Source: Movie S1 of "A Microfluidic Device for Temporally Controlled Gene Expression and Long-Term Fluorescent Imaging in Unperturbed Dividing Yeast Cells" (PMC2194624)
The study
The authors built a flow cell in which Saccharomyces cerevisiae are held between a PDMS-coated coverslip and a cellulose dialysis membrane, with medium flowing above the membrane, and tested it for time-lapse imaging, cell tracking and control of gene expression.

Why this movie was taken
It documents ordinary growth in the device and the output of the annotation software. Wild-type cells (W303 background) carry the bud neck marker CDC10-YFP, which localizes to the neck at bud emergence and disperses at cytokinesis. No inducer pulse is described. The device is kept at 32 °C; medium is probably SCD. Three panels show the same field. Left: phase contrast with CDC10-YFP in yellow. Middle: segmented cell contours in red, with black lines that appear to be the parentage links. Right: contours in red, with blue marks that appear to be the bud neck annotation. One frame every 3 min; the printed clock runs from 3 to 591 min. A scale bar is drawn but its length is not given.

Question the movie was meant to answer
How do the cells grow and divide in this device over time, and how well can contours, bud necks and parentage be followed?

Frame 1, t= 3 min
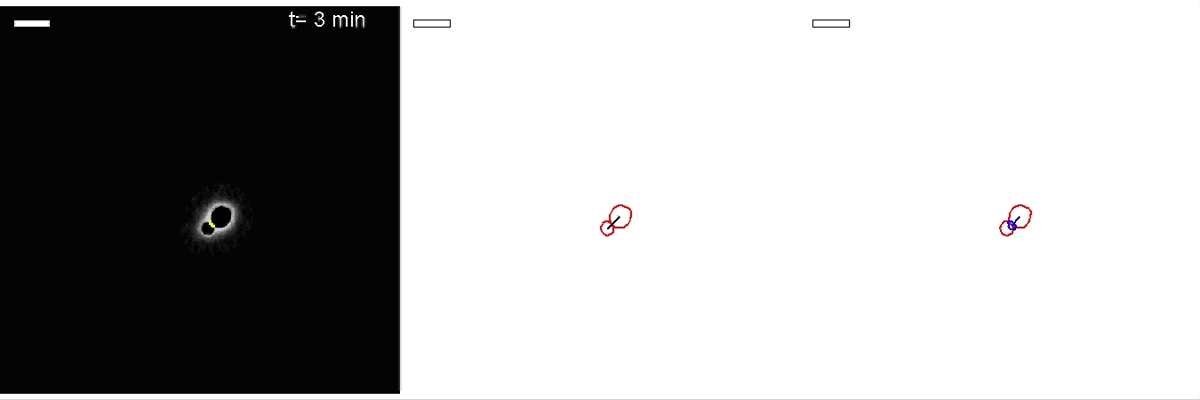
A single budding yeast cell is partway through a division cycle, and it will found whatever colony this device supports. The mother carries one bud, already a little over half her diameter, and CDC10-YFP sits as a compact signal where the two bodies meet. Cdc10 is a septin. From other work, septins assemble at the chosen bud site in late G1, form a collar at the neck that scaffolds cytokinesis proteins and limits diffusion between mother and bud, then split and disassemble around and after cytokinesis. The neck signal therefore indicates that this pair has probably not finished dividing. Bud size suggests a cell past G1, likely in S/G2 or approaching mitosis, but without a nuclear marker the phase is a guess.

Growth at this stage is directed mostly into the bud, fed here by medium diffusing through the cellulose membrane, which also holds the cells in one plane. Daughters are normally born smaller than their mothers and spend longer in G1 before budding, so the two lineages should drift out of step. The film tests whether growth stays steady under confinement and whether septin-marked necks let the software assign parentage; here it outlines both bodies, marks the neck and links bud to mother.

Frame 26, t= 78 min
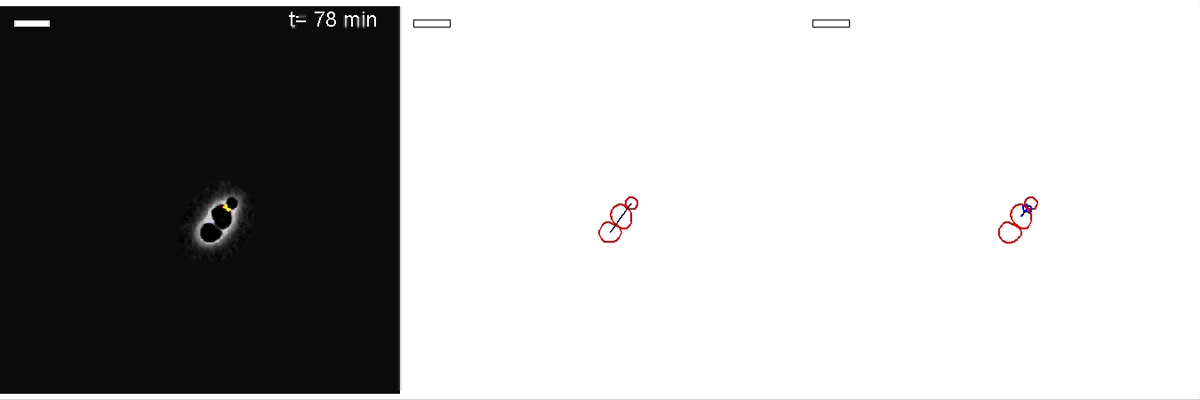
The founding mother has completed one division and started the next, while her first daughter is still unbudded, so the two lineages are already out of step. CDC10-YFP holds at the old neck through 27 min and is gone by 30 min, placing septin disassembly, and probably cytokinesis, between those times. The daughter stays pressed against her mother.

Septin reappears on the mother's far side as a trace at 42 min and a compact site at 45; a small bud is visible there by about 51-54 min and has enlarged by 78 min. Her unbudded period was thus only about 12 to 18 min. The daughter has instead grown to about her mother's size without a septin signal, consistent with the longer, size-dependent G1 known for daughters.

Budding opposite the previous division site is not the axial pattern of typical haploids; W303 haploids often deviate because of a *bud4* mutation, though a diploid would also fit. The neck annotation marks the new bud before its contour is drawn, so septin gives the software an earlier cue than shape.

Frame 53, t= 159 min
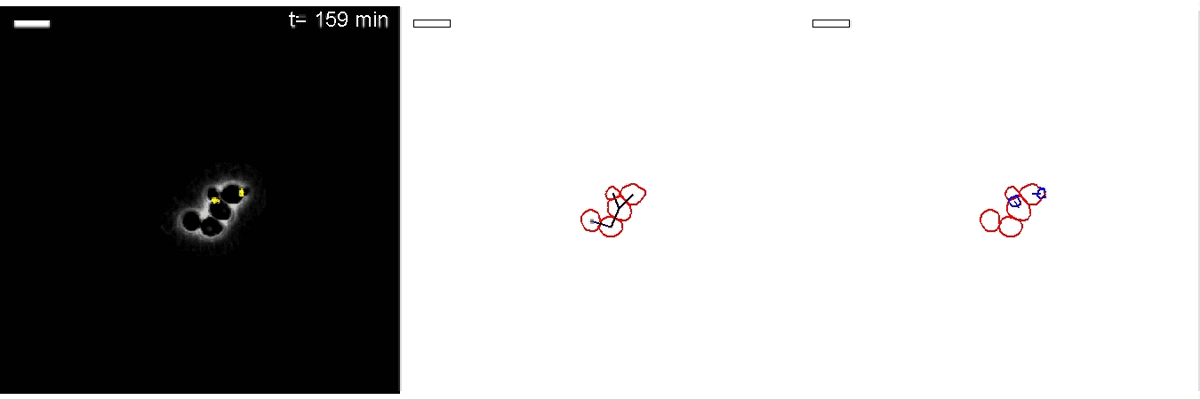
The colony now holds four cells, two of them carrying small buds, and the daughters' delay looks confined to G1. The first daughter assembled septin at 87-90 min, after about 57 to 63 min unbudded, then raised a bud and lost CDC10-YFP from its neck between 156 and 159 min. Her septin lasted about 66 to 72 min, the same as her mother's second collar, so the budded phase seems alike in both.

The founder's second neck cleared between 111 and 114 min, and she had a new septin site by 132 min, 15 to 21 min later. That second daughter was roughly 30% larger in outline at separation than the first had been, and she assembled septin by 141-144 min, after about 27 to 33 min. Her shorter wait probably reflects larger birth size.

Both daughters bud on the side away from their birth site, the second almost directly opposite it and the first roughly 110 degrees round, while the founder now buds beside her latest division site. This fits either a diploid or a *bud4* haploid better than strict axial budding. The software links bud to parent only once it separates their contours; the second daughter's bud still has only its septin mark.

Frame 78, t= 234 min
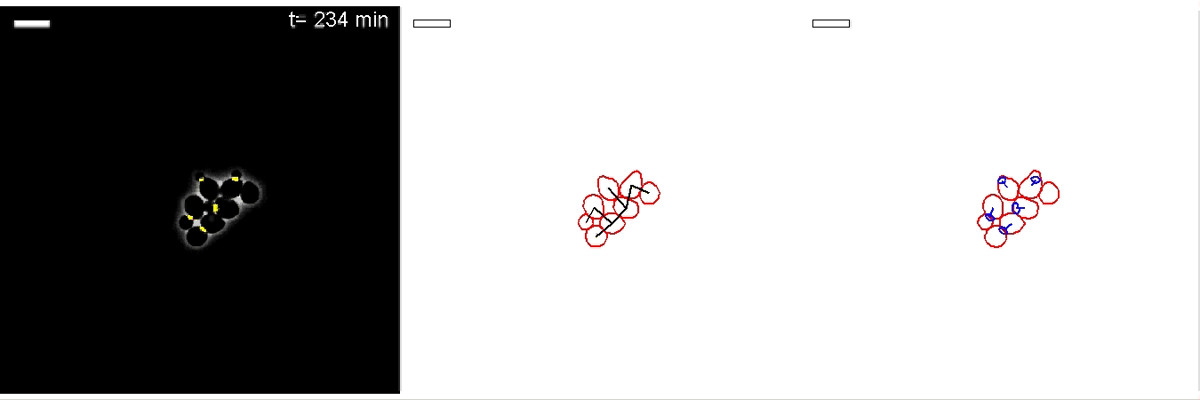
Two more divisions bring the colony to six cells, five of them with a septin site, so proliferation continues without obvious slowing. The founder's third neck lost CDC10-YFP between 183 and 186 min, after about 51 to 57 min, and the second daughter's cleared between 198 and 204. Mothers rebud quickly. The first daughter, who divided by 159, had new septin by 174 and a bud by about 183; the second daughter's new site appeared at 210-213, about 9 to 15 min after her neck cleared. The founder was slower: faint spots flicker beside her from 195, but a compact site stands only from about 213.

Two newborns placed their first septin sooner than the founder's first daughter had. The first granddaughter did so at 195-198, roughly 36 to 42 min after separation, and the founder's third daughter at 213-216, after 27 to 33. Both were larger at birth than that first daughter, by about 30% and 15% in outline, which fits size-dependent G1. Only the newest and smallest daughter remains unbudded. The founder's third daughter buds nearly opposite her birth site, but the granddaughter buds from her flank, about 100 degrees round.

Between 183 and 186 min the granddaughter swung against the founder, probably pushed passively or displaced by flow, yet her link survived. The second daughter's new bud is still merged into her contour.

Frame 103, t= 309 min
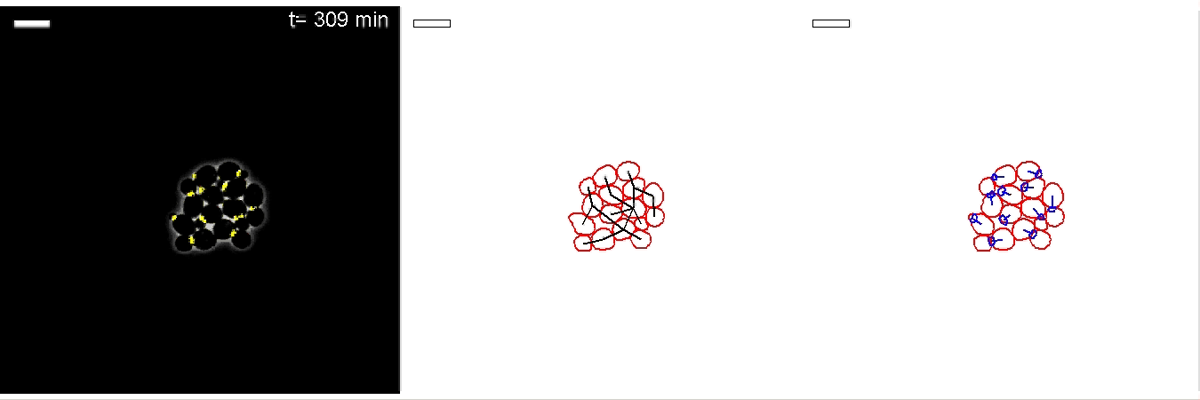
The colony has passed through a burst of divisions and is already budding again: all five septin-marked necks cleared, taking six cells to eleven, and eleven CDC10-YFP sites are now present, so apparently every cell has left G1. The lowest neck lost its signal between 240 and 246 min, the left and central ones by 255 and 258, and the two outermost at 264-267 and 273-279. The last unbudded daughter assembled septin only at 249-252 min, about 45 to 54 min after separating. She was the smallest newborn since the founder's first daughter, so her long wait again fits size-dependent G1, as does her budding from the flank and not the far pole for loose budding polarity.

Larger newborns re-enter faster. The two outermost placed septin roughly 20 to 30 min after their necks cleared, further support for a short G1 in large-born daughters. Going from six to eleven cells in 75 min implies doubling in about 85 min, though few, loosely clustered divisions make this rough.

Between about 282 and 297 min the protruding daughters were drawn against their neighbours, one of them in a single 3 min step, and the colony rounded up, probably passively through growth and confinement. Septin sites in the interior now lie so close together that assigning new buds relies increasingly on continuous tracking.

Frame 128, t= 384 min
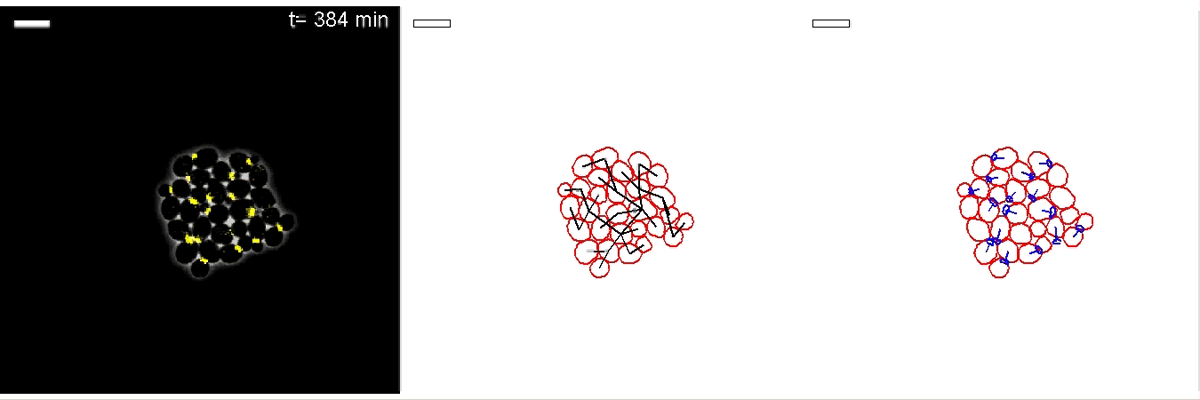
The colony keeps growing at a near-steady pace, but its divisions are spreading out in time. Its area rises nearly 1.9-fold in 75 min, in agreement with the earlier doubling estimate. The necks present at 309 min did not clear together: the right-hand one was gone by 312, one at the lower edge by 315, its neighbour by 324-327, and the upper right and upper left necks by about 351 and 369. Where their assembly was seen, these collars lasted about 55 to 60 min. Small differences in birth size and G1 length have probably accumulated.

Re-entry stays quick. The mother at the bottom edge shows a trace of new septin at 333 min, within about 6 to 12 min of losing her old signal, a compact site by 336 and a bud by about 351. The upper right mother has new septin by 360-363 min, 9 to 15 min after her neck cleared, and a small bud by 384.

About fifteen septin sites are now present, many in the interior, so crowding has not halted budding there; medium crossing the membrane presumably reaches those cells. Rim buds push outward, while touching interior necks make parentage harder to verify.

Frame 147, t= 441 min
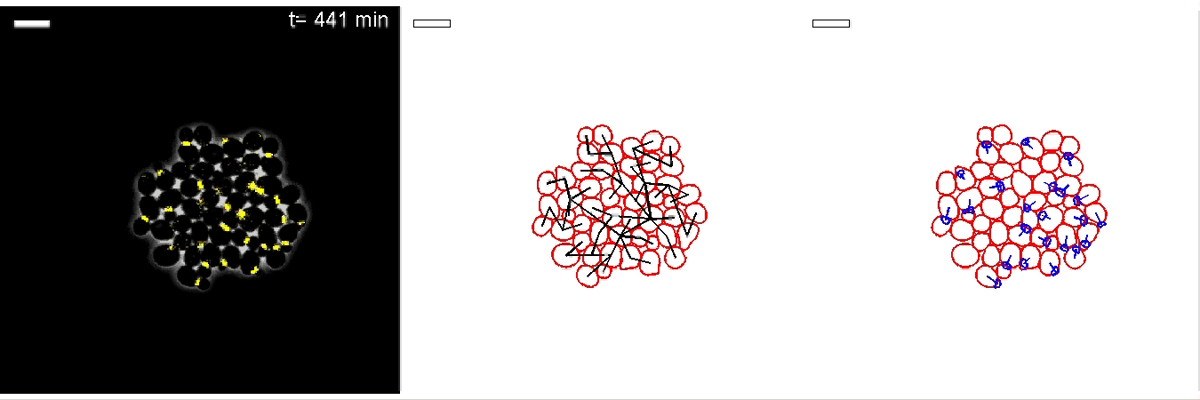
The colony is still growing near-exponentially, and crowding has not measurably lengthened the septin-marked phase. Its area rises about 1.7-fold in 57 min, a doubling time near 75-80 min. The upper right mother's neck, marked since 360-363 min, lost CDC10-YFP between 426 and 429, a lifetime of 63 to 69 min that lies within the range of the founder's cycles. She carries a new mark by 438-441.

A daughter on the lower edge separated by 393 min, had her own septin by 417 and a distinct bud by 432. She buds from her flank, as some earlier first-time budders did, so opposite-pole budding is not the rule here.

Cycle phase is now patchy. Several necks on the right cleared around 402-411 min, and by 441 that side, especially its lower half, is dense with new sites while necks in the left interior have faded. Neighbours are often close relatives, so inherited timing probably explains this better than a nutrient gradient. Sites still form in the interior, where links now overlap heavily and depend on earlier tracking.

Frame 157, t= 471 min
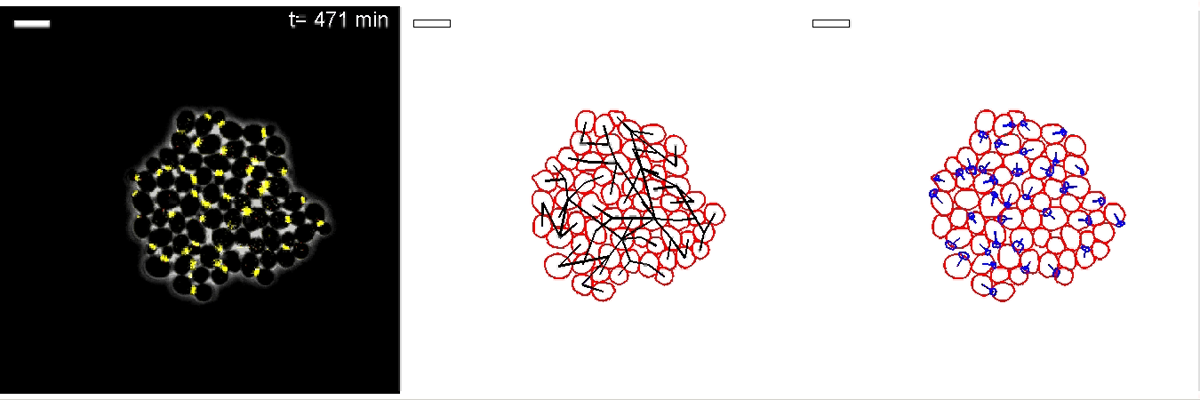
The colony keeps its pace, but the side rich in septin marks has switched, which points to staggered lineages and not a fixed nutrient gradient. Area grows roughly 1.3-fold in 30 min, still a doubling time near 80 min. On the left, two necks lose CDC10-YFP around 456-462, while new septin sites accumulate along the upper left rim and inside it by 471. Several lower right necks, strong through 462, have faded or broken into speckles by 471. A starved or favoured side should not trade places this quickly; closely related cells moving through septin assembly and disassembly together probably would.

The assembly-to-bud sequence is clear at the top edge: one unbudded cell gains septin by 456 and has a small bud by 471. Near the upper right, a mark distinct by 447 also has a visible bud by 471. The rightmost and bottom mothers retain their necks throughout while their buds enlarge, pushing the colony edge outward. Interior sites keep appearing, so crowding still does not block budding.

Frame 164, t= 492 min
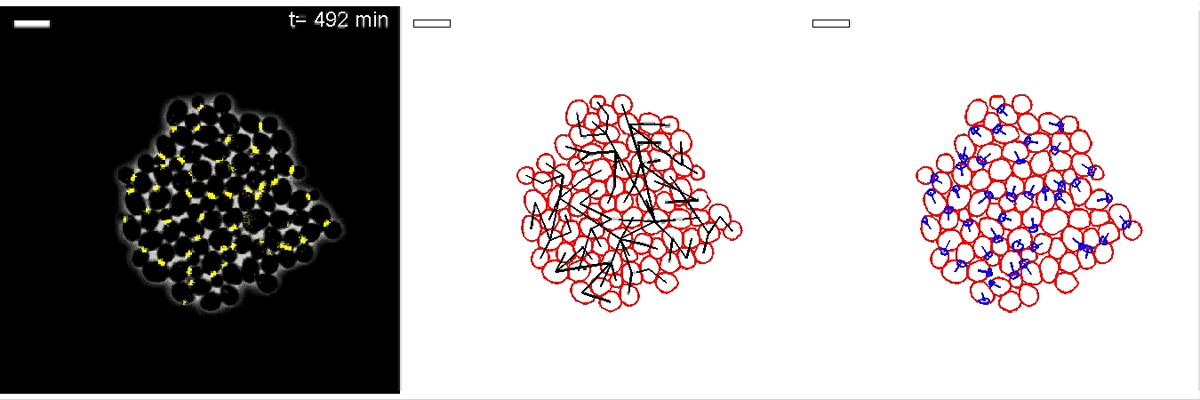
The colony keeps budding at an unchanged pace, and one full division-to-rebudding turnaround is visible. The bottom mother, whose neck was still marked at 471 min, loses CDC10-YFP by about 474-477; by 492 she has a faint new septin site facing the free edge. Her gap of roughly 15-21 min matches the founder's first cycles, so more than eight hours in the device has not delayed re-entry in this mother.

Elsewhere septin-marked cells are directing growth into buds. The rightmost mother's bud gains its own contour by 477 and the upper left rim bud by 483; both enlarge while their necks stay marked, as expected before cytokinesis. The lower right, where marks had faded at 471, has distinct sites again by 486-492, supporting staggered lineages over local starvation. Area rises about 1.2-fold in 21 min, still consistent with doubling near 80 min. Interior marks persist, although overlapping links leave individual parentage there hard to check.

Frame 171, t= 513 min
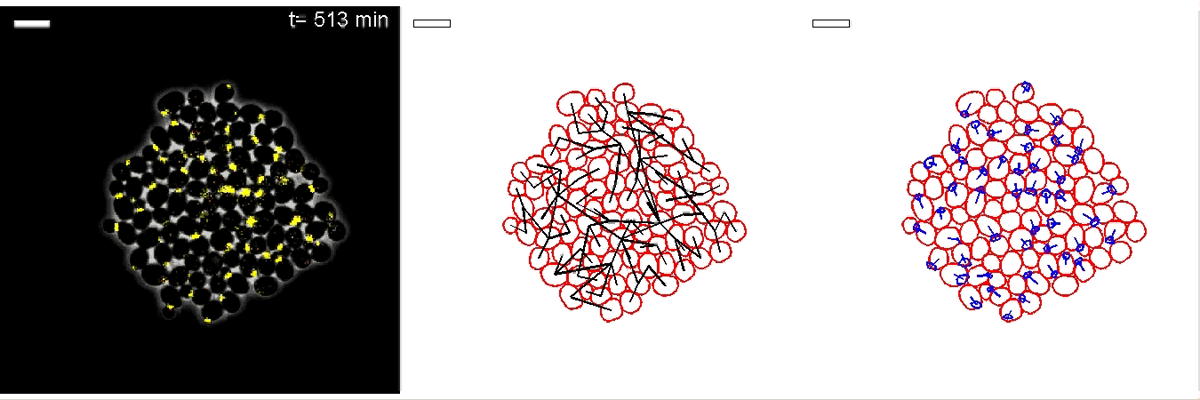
The colony is turning over several rim divisions at once, and newly separated cells are re-entering the cycle without visible delay. The rightmost neck loses CDC10-YFP between about 495 and 507 min, after its bud had filled out. The upper right bud's neck and the one at the top edge hold through 510 and are gone by 513. If the top neck is the one assembled by 456, its septin lasted about 54-63 min, within the founder's range.

Fresh septin appears in other cells: on the flank of the large upper left cell and in a bottom rim cell by 507, and on the free side of a top cell by 510-513. The left rim neck stays marked while its bud becomes a separate contour by 513, as expected before cytokinesis.

Area grows about 1.2-fold, still doubling near 80 min. The merged signal in the centre probably reflects crowded necks plus background, so it gives little evidence of individual septin fates.

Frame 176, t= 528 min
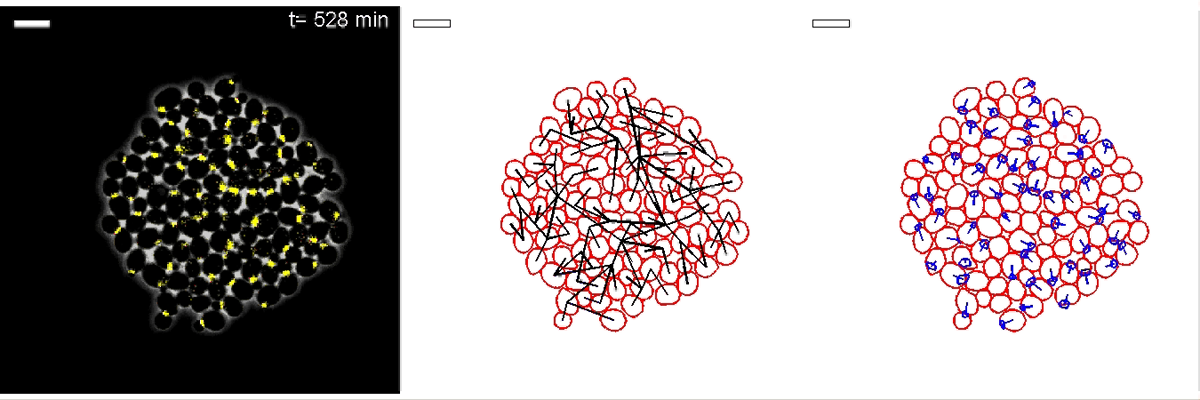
Cells on the rim are entering new budding cycles as neighbours finish theirs, so the colony still has no common phase. A large lower right cell, unmarked at 513 min, shows a trace of CDC10-YFP on its free flank at 516 and a stable site from 519, probably a septin ring assembling ahead of bud emergence. An upper right cell does the same by 522-525. Beside the rightmost pair, which divided around 495-507, a weak mark firms up by about 519, consistent with quick re-entry. Just above them, the neck of an already enlarged bud clears by 525-528, indicating septin disassembly and probably cytokinesis.

The lower left bud gains its own contour by 516 and keeps its neck mark, so growth is still going into it. Bottom and top cells hold free-edge sites without separately outlined buds.

The central signal resolves into several spots that persist in place, so more of it probably comes from real necks than I suggested at 513. Colony expansion is modest and fits the earlier pace.

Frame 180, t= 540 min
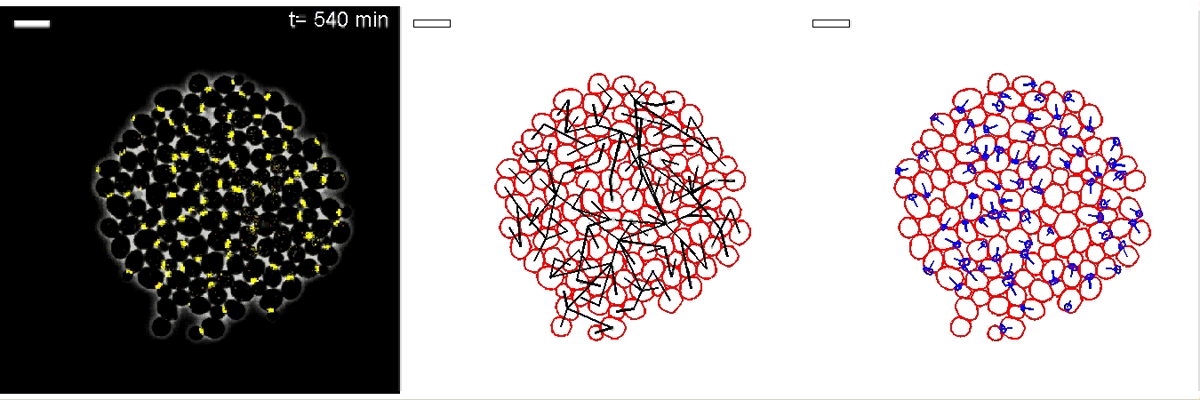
Rim cells that assembled septin earlier are now growing buds large enough to outline, though the delay differs widely between neighbours, while other cells finish the same cycle. The top cell marked since 510-513 min has a bud that is plainly visible beside its collar, but its contour is still merged with hers. The cell just beneath her, whose septin appeared only around 522, has a separately contoured bud by 534, about 12 min later. The bottom cell's bud gains a contour at 537, roughly 33 min after septin was annotated there. All three keep CDC10-YFP, so their growth is probably still directed through an open neck. The lower right cell's site, stable since 519, persists without an outlined bud. Conversely, the lower left neck, whose bud was outlined by 516, loses its signal by 540, about 45-51 min after septin appeared, implying septin disassembly and probably cytokinesis.

In the interior right of centre, several marks present at 528-534 give way to diffuse speckles by 540, while sites to the left remain dense. Related cells probably disassembled septin close together, although the speckles could be background raised by display scaling. Modest expansion fits an 80 min doubling time.

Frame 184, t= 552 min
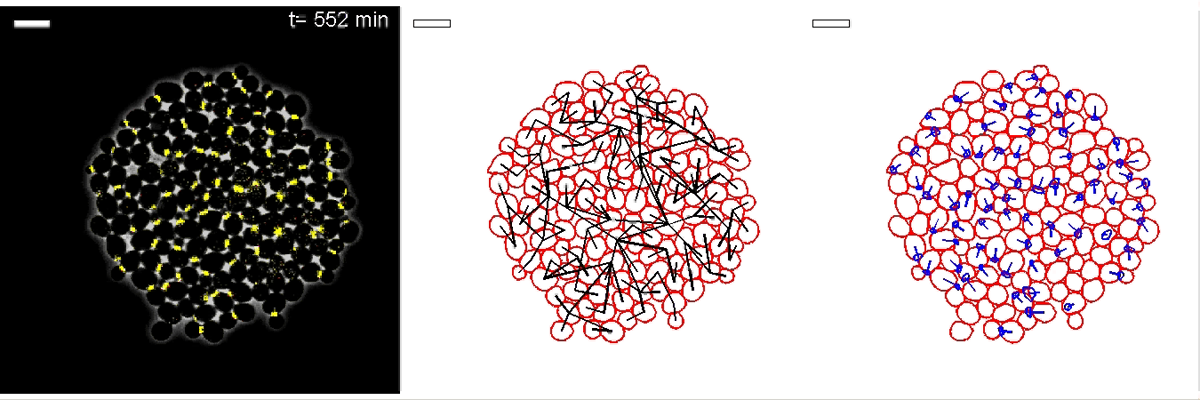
Several rim cells that had already placed septin are now putting growth into new buds, and the earlier order of septin first, outline later holds again. The lower right cell marked since 516-519 min has a separately contoured bud by 546, 27-30 min after its site appeared. The top cell's bud, visible for some time, gains its contour only at 549, 36-39 min after septin, so the delay reflects how soon the software can split the pair as well as bud growth. Other rim buds gain outlines on the right by 543 and at the upper right and lower left by 549; the upper right one took 24-27 min. The bottom bud keeps enlarging behind a CDC10-YFP-marked neck, so that pair has probably not completed cytokinesis.

Right of centre, where marks had faded at 540, distinct annotated sites return by 552. That favours division followed by quick re-entry over background alone, although speckles persist. Area rises roughly 1.1-fold, still compatible with 80 min doubling.

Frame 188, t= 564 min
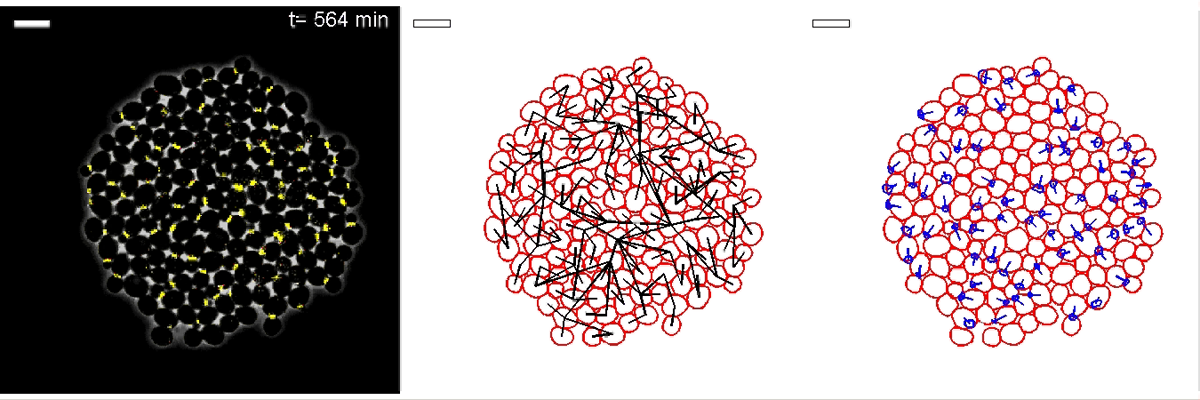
Necks in the upper left are clearing a few at a time while others hold and new ones form, so the colony still runs as staggered cycles without a common phase. In the upper left quarter the annotated sites fall only from about 18 at 552 min to 15-16 by 558-564. In a row of four CDC10-YFP marks across its interior, two clear between about 555 and 564, and the other two keep their annotation. The whole colony's signal dims at 564 in every region while the number of annotated necks stays the same, so that step is focus or display threshold and does not report disassembly.

The bottom pair is clearer: its neck goes dark by 558, before the general dimming, after the bud had filled out. Its septin was annotated from about 504, giving a lifetime of roughly 50-55 min, within the range of the founder's cycles. Meanwhile the small lower right bud keeps enlarging behind a marked neck.

Toward the upper right, compact sites form by 558 where 552 showed mainly speckles, and they persist, suggesting new septin assembly. A large upper right rim mother loses her own neck by 564. Area rises about 1.1-fold, still compatible with 80 min doubling.

